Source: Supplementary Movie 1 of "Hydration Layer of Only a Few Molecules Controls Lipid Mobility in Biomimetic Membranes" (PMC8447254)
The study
The authors prepare artificial supported lipid bilayers on mica, with no cells, and use fluorescence microscopy and photobleaching recovery to examine how membrane structure and lipid mobility depend on the amount of water around the membrane. They compare bilayers under bulk water, bilayers left open to room air, and bilayers kept under nitrogen of controlled humidity.

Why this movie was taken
It covers the open-air condition. Most of the bulk water was pipetted off and the sample was left to equilibrate to room humidity (about 30% RH) at room temperature. The bilayer is 14:1 PC, sphingomyelin and cholesterol (1:1:1) with a trace of GM1. Red is Atto-633-DOPE, marking the liquid-disordered phase; green is cholera toxin B-Alexa 488 bound to GM1, marking the liquid-ordered phase. Areas without either label look black. Single-panel laser-scanning confocal view; the printed clock runs from 0.0 to 9.5 min. Scale bar 50 µm.

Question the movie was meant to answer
What, if anything, happens to the bilayer and to each of its two phases over time while the sample is open to room air?

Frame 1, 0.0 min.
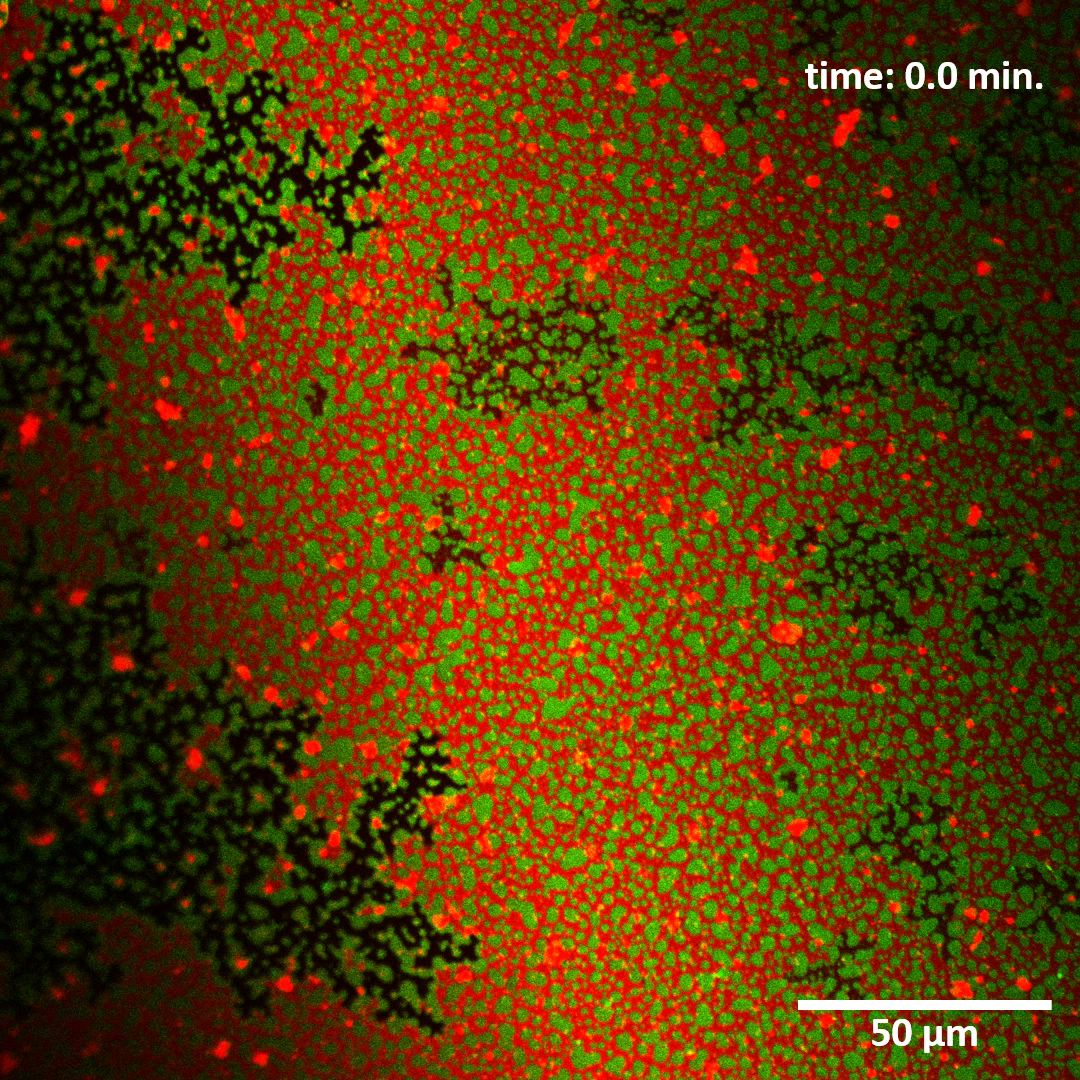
This is a single artificial lipid bilayer on mica, held together by the hydrophobic effect, with water hydrating its headgroups and probably a thin water film separating it from the support. Sphingomyelin and cholesterol pack into a liquid-ordered phase, reported by cholera toxin bound to GM1, while the short, unsaturated 14:1 PC dominates a looser liquid-disordered phase carrying Atto-633-DOPE. Line tension, partly set by their thickness mismatch, favours compact domains. The experiment asks whether each phase survives when open air draws away the water that keeps the lipids assembled and mobile.

The phases are well separated now: rounded or merged ordered islands, a few micrometres across, sit in a continuous disordered matrix. The membrane is already damaged, though. In branched patches the disordered label is largely missing between islands, yet the ordered islands remain, and the patch borders thread around them. This suggests selective loss of the disordered phase, probably exposing mica, although dye depletion alone could look similar. The smaller patches keep faint disordered signal, so they may be only partly emptied. Compact Atto-633-rich bodies are probably lipid aggregates or unfused vesicles. One frame cannot show whether drying made these gaps or whether they are growing; the broad dimming toward the edges may be uneven illumination or focus.

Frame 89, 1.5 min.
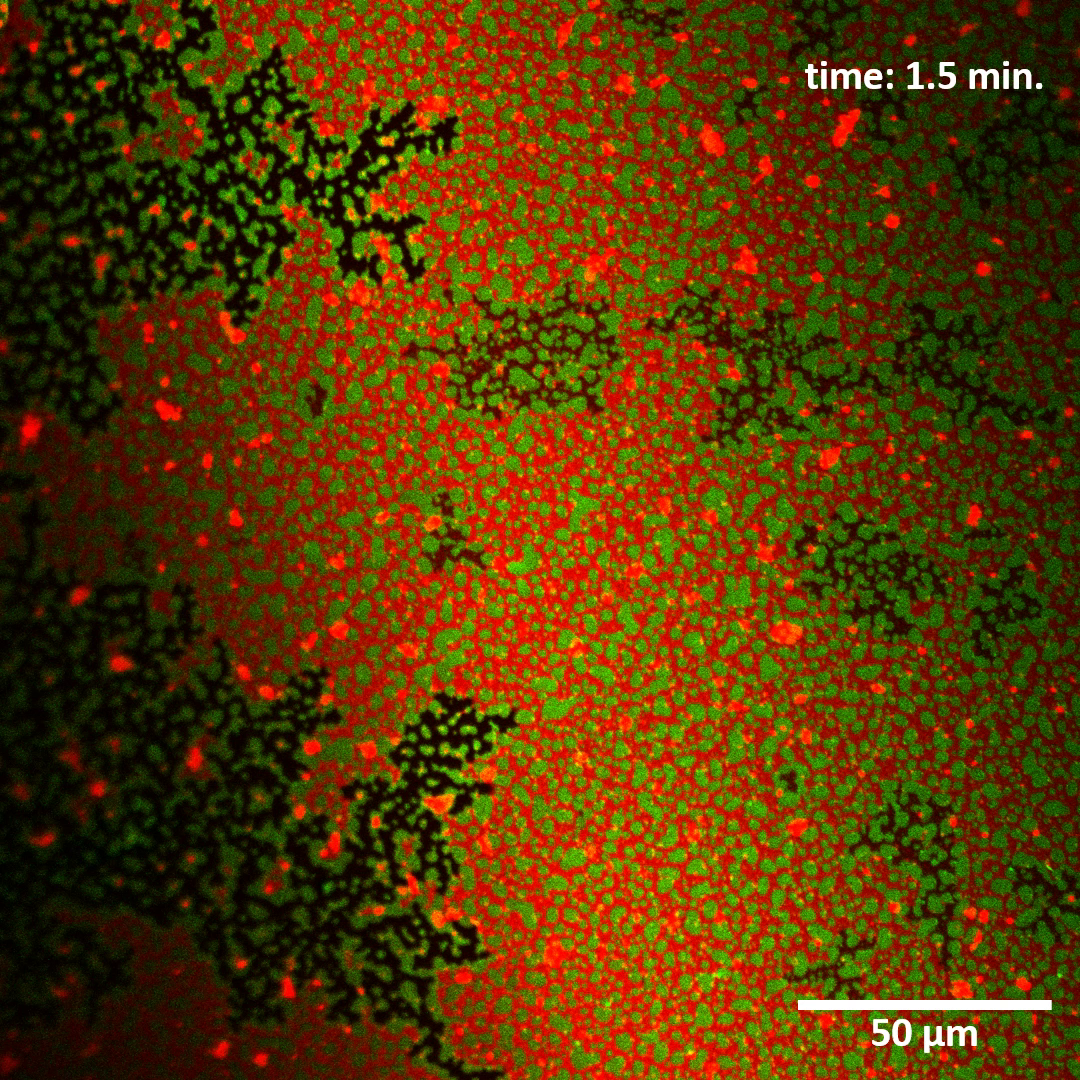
The disordered phase is now being lost along moving fronts, so the large gaps are growing. The two big emptied regions send branched fingers into intact membrane, the fastest by about 15 µm, or roughly 10 µm per minute by the printed clock. Each finger runs through the disordered channels between ordered islands, which stay behind in nearly their original places. The island pattern therefore probably sets the branching. A sharp advancing edge beside still-bright matrix argues against photobleaching.

Receding water probably exposes the bilayer to an air-water interface that pulls off weakly cohesive disordered lipid. The ordered phase, held by tight sphingomyelin-cholesterol packing and perhaps by bound cholera toxin, resists. The frames do not show where the lost lipid goes: it may be carried away with the water, spread at its surface, collect in aggregates or be pushed into the membrane ahead.

The smaller patches behave differently. They do not spread, and the faint Atto-633-DOPE signal between their islands rises by about 15–18%, roughly twice the gain in the surrounding matrix. Disordered lipid is probably seeping back in, so these look like older defects in membrane that is still under water rather than early stages of this front.

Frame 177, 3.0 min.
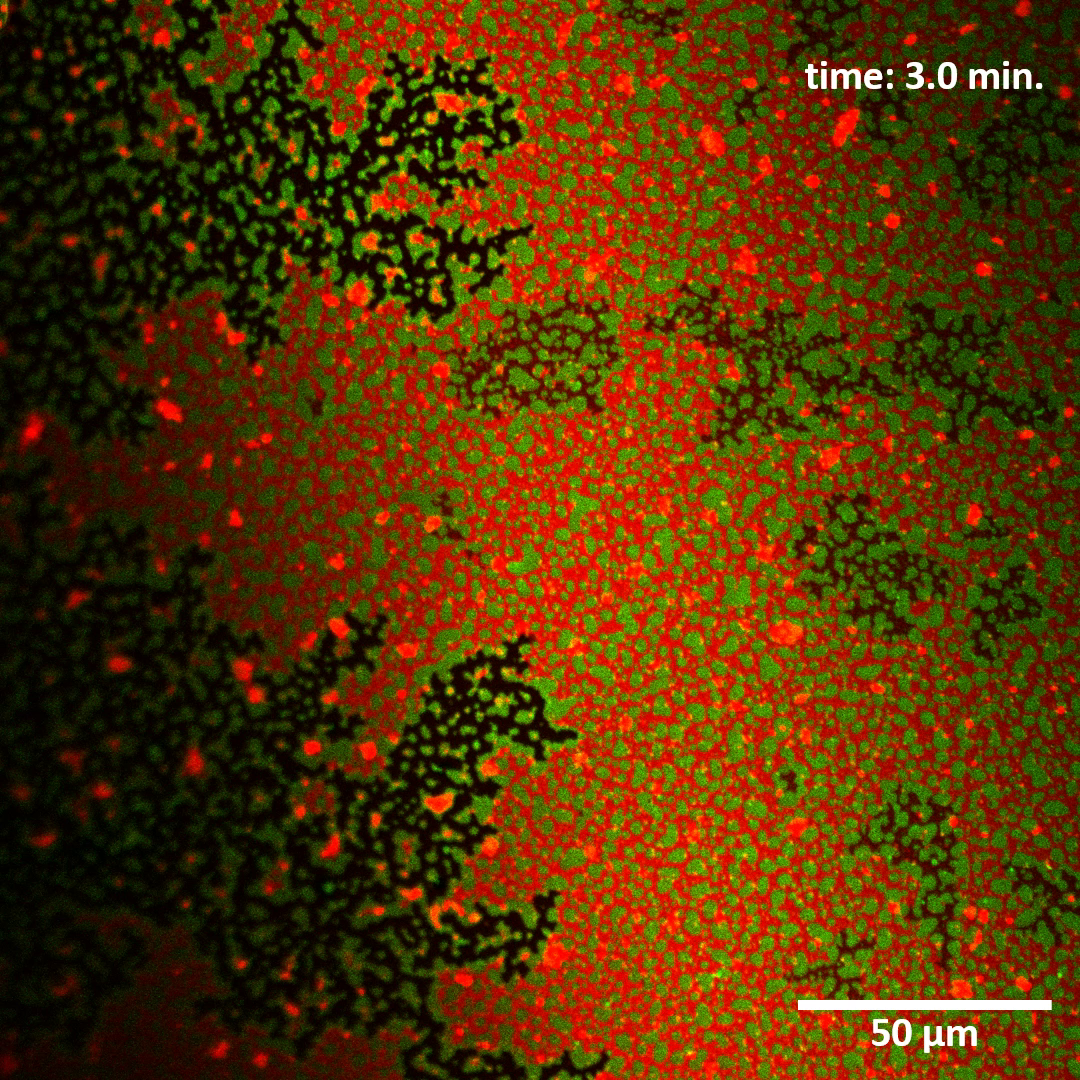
The membrane keeps losing its disordered phase, and the fingers gain another 11–15 µm. Much of this appears by 2.0 min, but the printed clock skips 1.0 min and the slow fading and refilling also take a double-sized step there, so the apparent burst may be a timing gap. The lower front's leading tip does stall afterwards while side branches open nearby. Such uneven growth suggests that the receding water edge pins in places, perhaps at ordered islands, and slips into the next weak disordered channel elsewhere. Ordered islands largely stay in place behind it, and small Atto-633-DOPE-rich pockets remain trapped among them.

Meanwhile, older defects ahead of the fronts keep closing. The two small ones between the large gaps shrink and fade, the larger patch beside them regains some disordered signal, and patches tens of micrometres farther away regain it too, by about a quarter. Disordered lipid there is evidently still fluid enough to flow, so that membrane is probably still hydrated. The intact matrix also gains about 12% in Atto-633-DOPE while the toxin signal on its islands holds level. Lipid displaced by the front may therefore supply the refill, though spreading from aggregates or a change in dye brightness could also contribute.

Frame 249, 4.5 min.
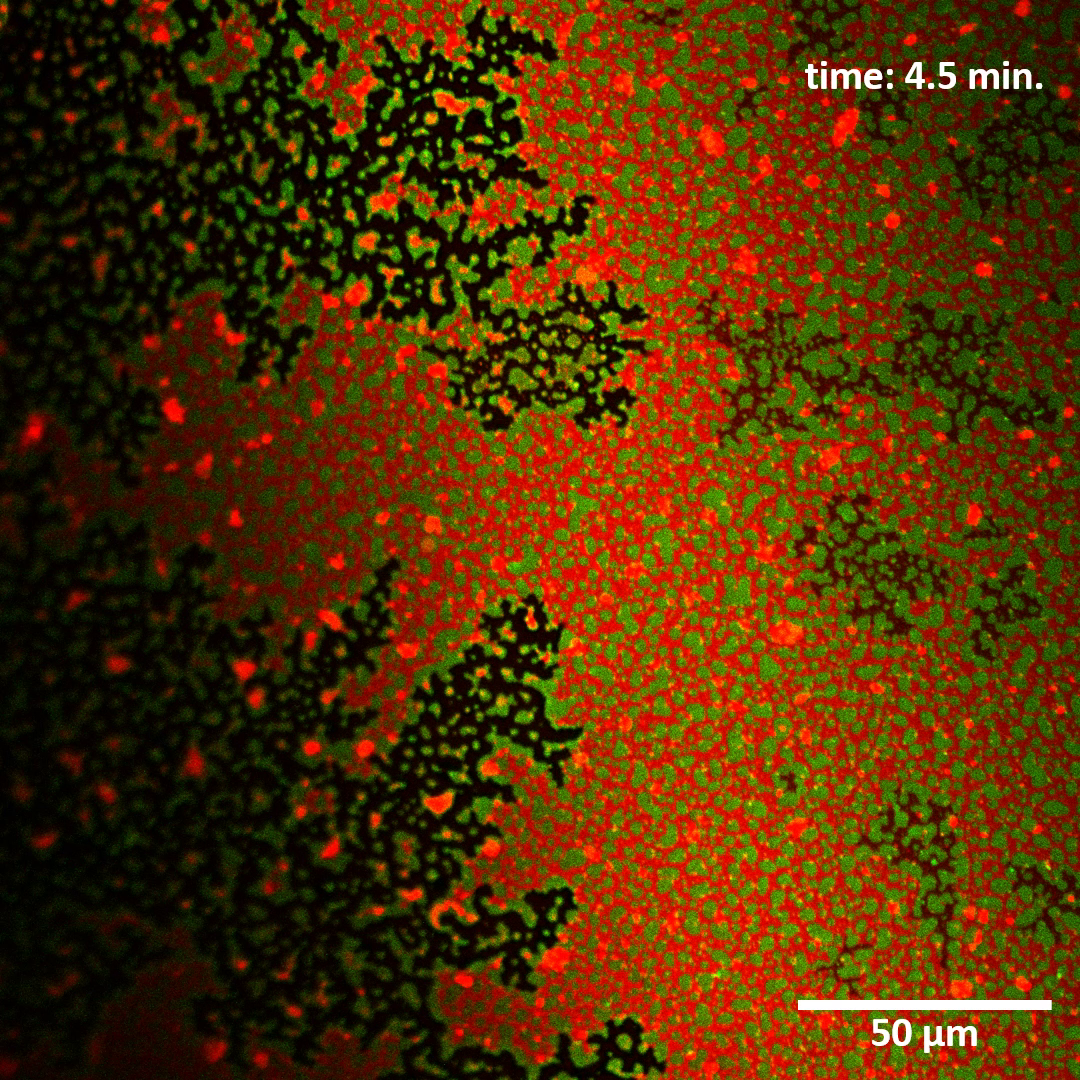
The receding front has now captured one of the partly refilled defects. The roughly 30 µm patch beside the upper gap was still regaining disordered lipid, then lost its faint Atto-633-DOPE signal across its whole width in about half a minute, far faster than the fingers advance. Sparse disordered lipid there probably resists the water edge less than intact matrix. The ordered islands stay in place but gain Atto-633-DOPE signal, so some displaced disordered lipid may have retracted onto or around them rather than leaving with the water.

The patch then acts as a new front, sending short fingers beyond its old border and joining the upper gap. Elsewhere fingers gain about 9–13 µm, while the lower front's foremost tip barely moves.

The two smallest defects between the gaps have essentially sealed, and the next patch ahead refills along its nearer edge, which fits lipid being pushed forward. Refilling therefore reflects surviving fluidity, but does not protect a patch once the front arrives.

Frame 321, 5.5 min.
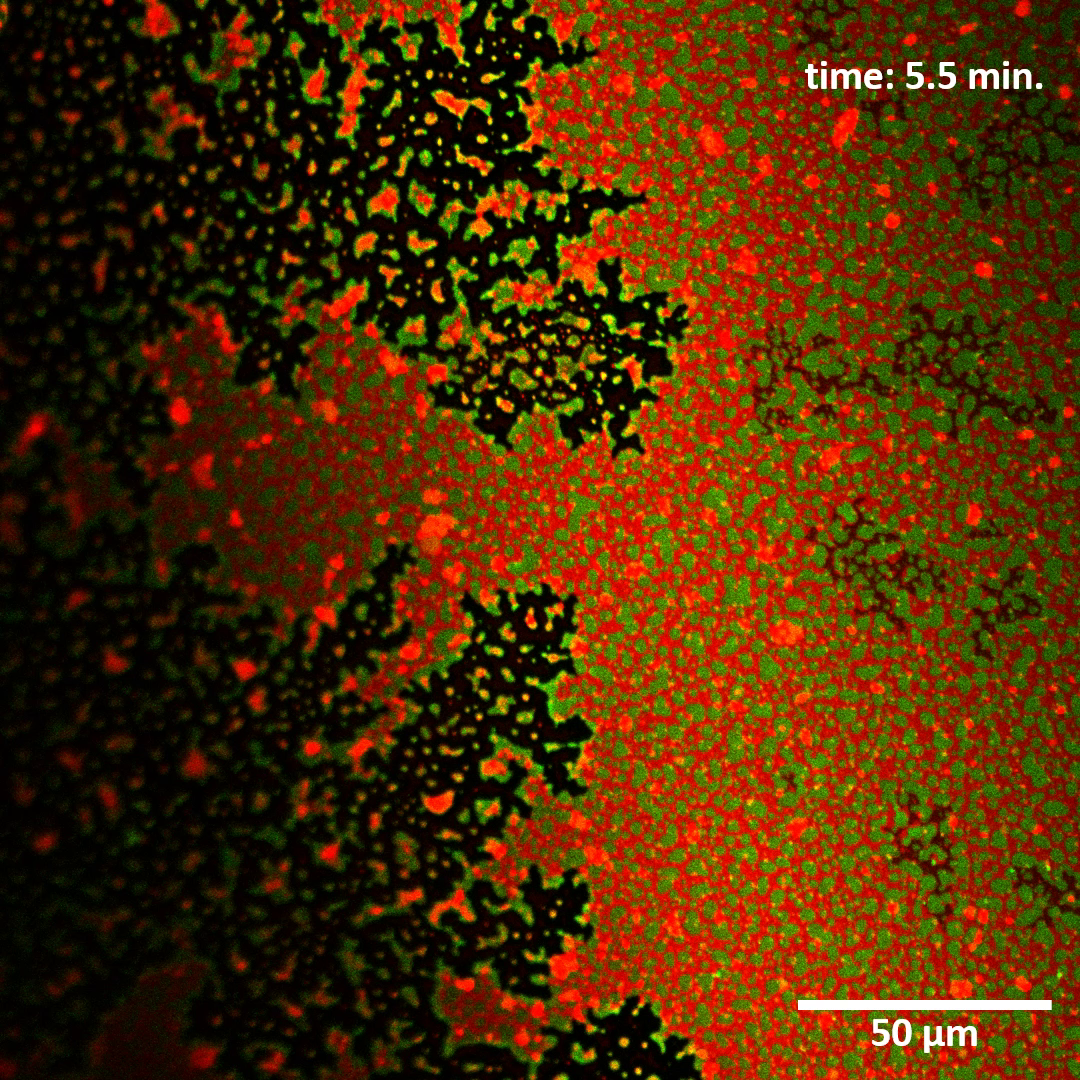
The ordered phase no longer simply stands its ground: behind the front, sphingomyelin-cholesterol islands contract. Broad, linked islands become smaller, rounder and more isolated, many compact spots now carrying both markers, and the area they cover in the older part of the upper gap falls from about 38% to 23%. The contraction steepens together, by 5.0 min, in ground emptied before the movie began and in the patch captured only about a minute earlier, so the time since the front passed does not set it. A shared change, perhaps loss of a last water film, probably frees the remnants to dewet, drawn together by edge tension and mixing with retracted disordered lipid into thicker deposits. Photobleaching would dim the islands, not redraw their outlines. Their toxin signal also falls faster than its earlier fading, so partial removal, or quenching in dense deposits, remains possible.

The front advances about 8–10 µm at the upper gap and captured patch, but only a few micrometres along much of the lower front. Ahead of it, the next defect fills by roughly 10 µm from its nearer side, and more distant patches close faster than before, so lipid flow reaches farther. Rounded Atto-633-DOPE-rich bodies enlarge in the intact neck between the gaps, perhaps storing displaced lipid as buds or aggregates.

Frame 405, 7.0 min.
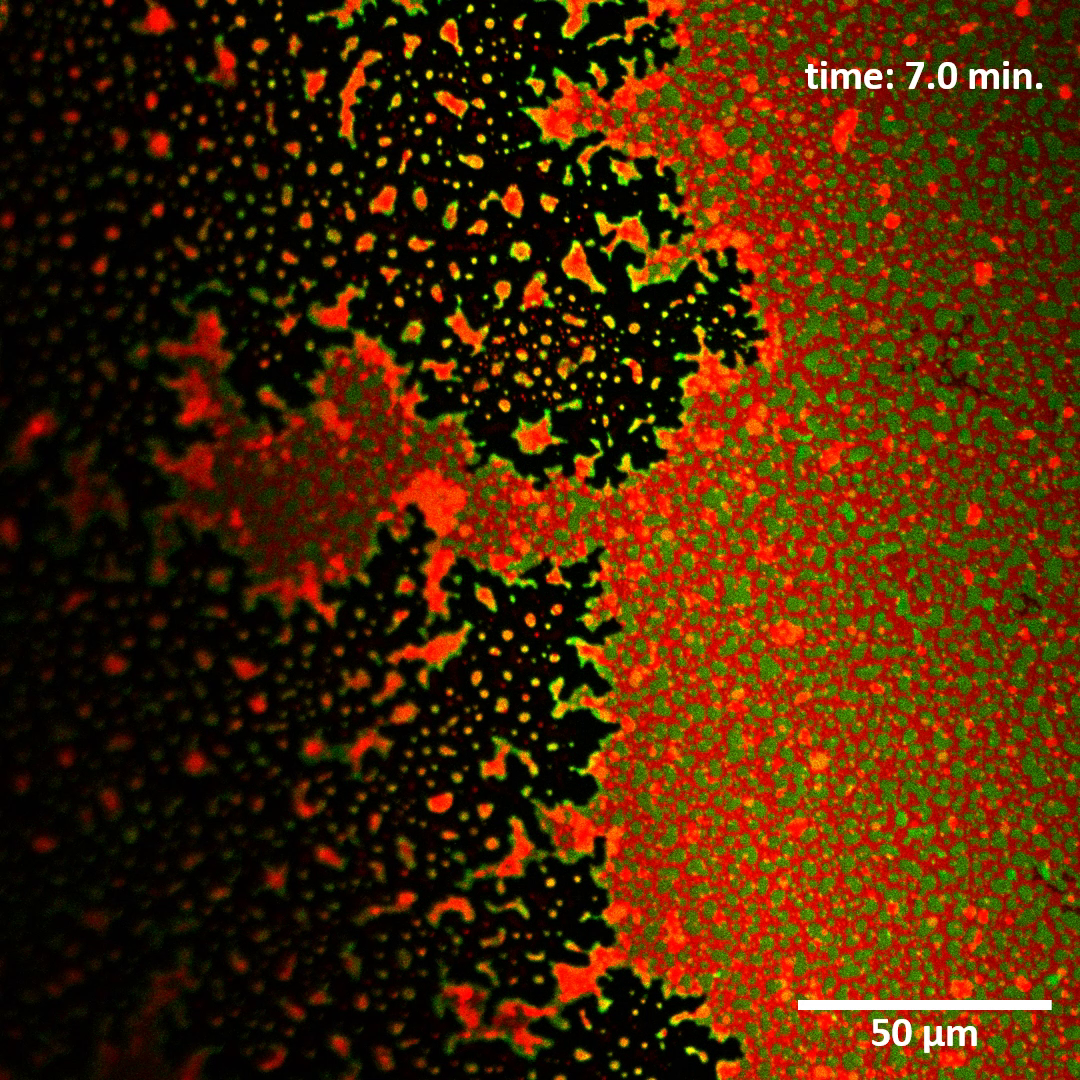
The front now drives two opposite outcomes: the bilayer it crosses collapses into deposits, while the membrane ahead heals. The upper front advances about 15 µm, at a fairly even 10 µm per minute, and the lower one only about 5 µm. Ahead of both, even tens of micrometres away, nearly all remaining defects seal before the front reaches them, leaving a few thin cracks. Disordered lipid fills between ordered islands that stay put, so the membrane there is still fluid and probably hydrated. The disordered phase brightens along the upper edge, supporting the idea that the front pushes lipid forward.

Behind it, remnants round up into compact, Atto-633-DOPE-rich bodies, many rimmed by cholera toxin. The intact neck narrows from roughly 28 to 16 µm, and its margins thicken into bright patches lacking clear ordered islands. Edge tension is probably retracting both phases into thicker aggregates, with ordered lipid or toxin collecting at the border. The patch captured earlier now keeps only about half of each marker's signal from just before its capture, more than fading explains. Some lipid therefore stays on the mica, while the rest has probably been swept away or is hidden by quenching in dense deposits.

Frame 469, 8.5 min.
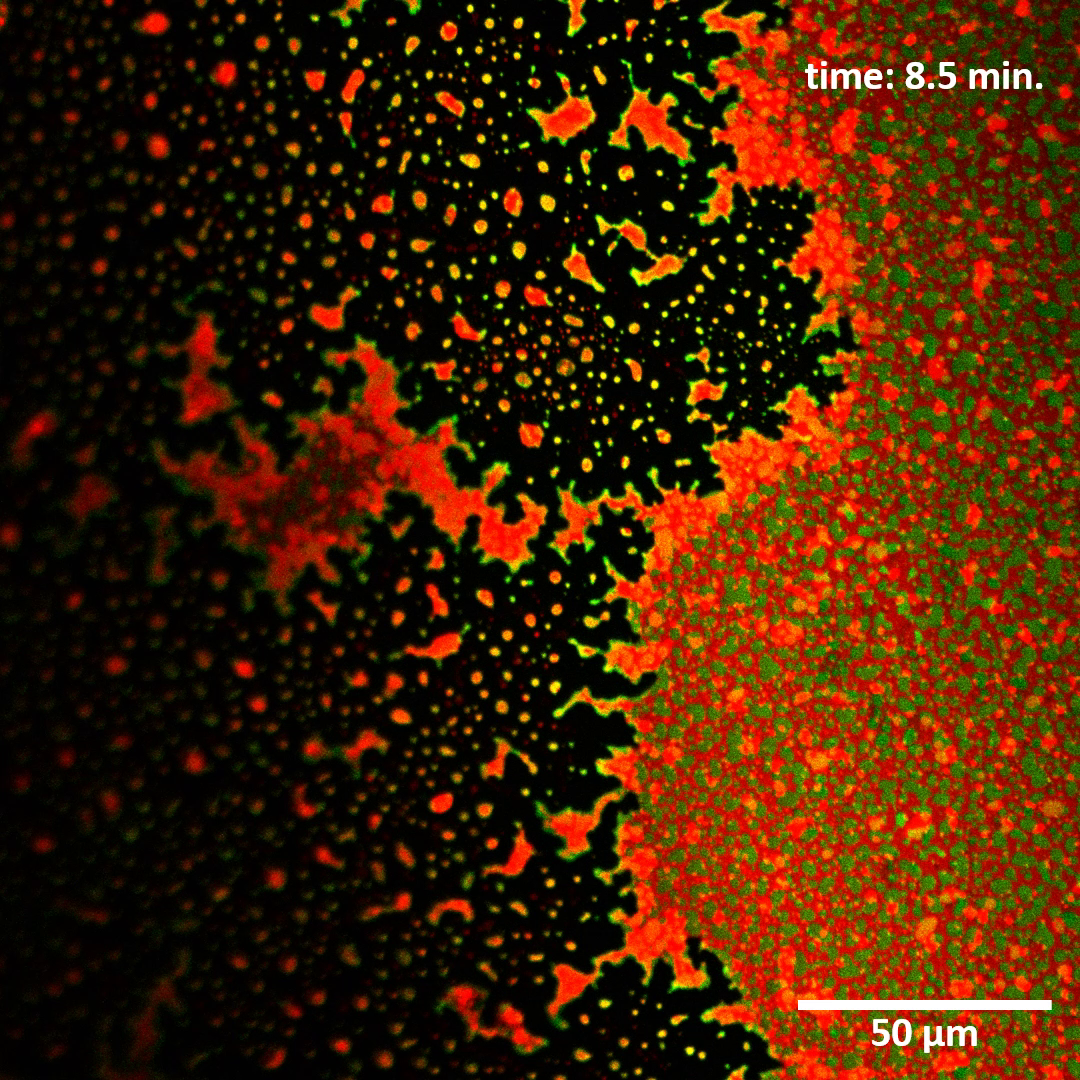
The front now sweeps both phases together into a thickening rim. The upper front advances about 17 µm, and up to 25 µm where it catches up beside its leading lobe, against roughly 6 µm along much of the lower one. Its edge becomes a band up to about 20 µm wide, rich in Atto-633-DOPE, where cholera-toxin-marked islands give way to rounded patches carrying both markers. Displaced lipid is probably folding or sliding over the bilayer as extra layers, though mixing of the phases could look similar.

Newly crossed ground keeps mostly dots of about a micrometre carrying both markers, so the early picture of ordered islands surviving in place no longer describes this front. Older deposits hardly move, probably because they are dry and pinned.

The neck thins, then breaks from the main membrane. Its stranded remnant shrinks and loses most distinct ordered islands. Ahead, the last cracks seal, so that membrane remains fluid, but bright Atto-633-DOPE-rich bodies multiply within it, even well away from the front. Displaced disordered lipid is probably now being stored there as buds or extra layers.

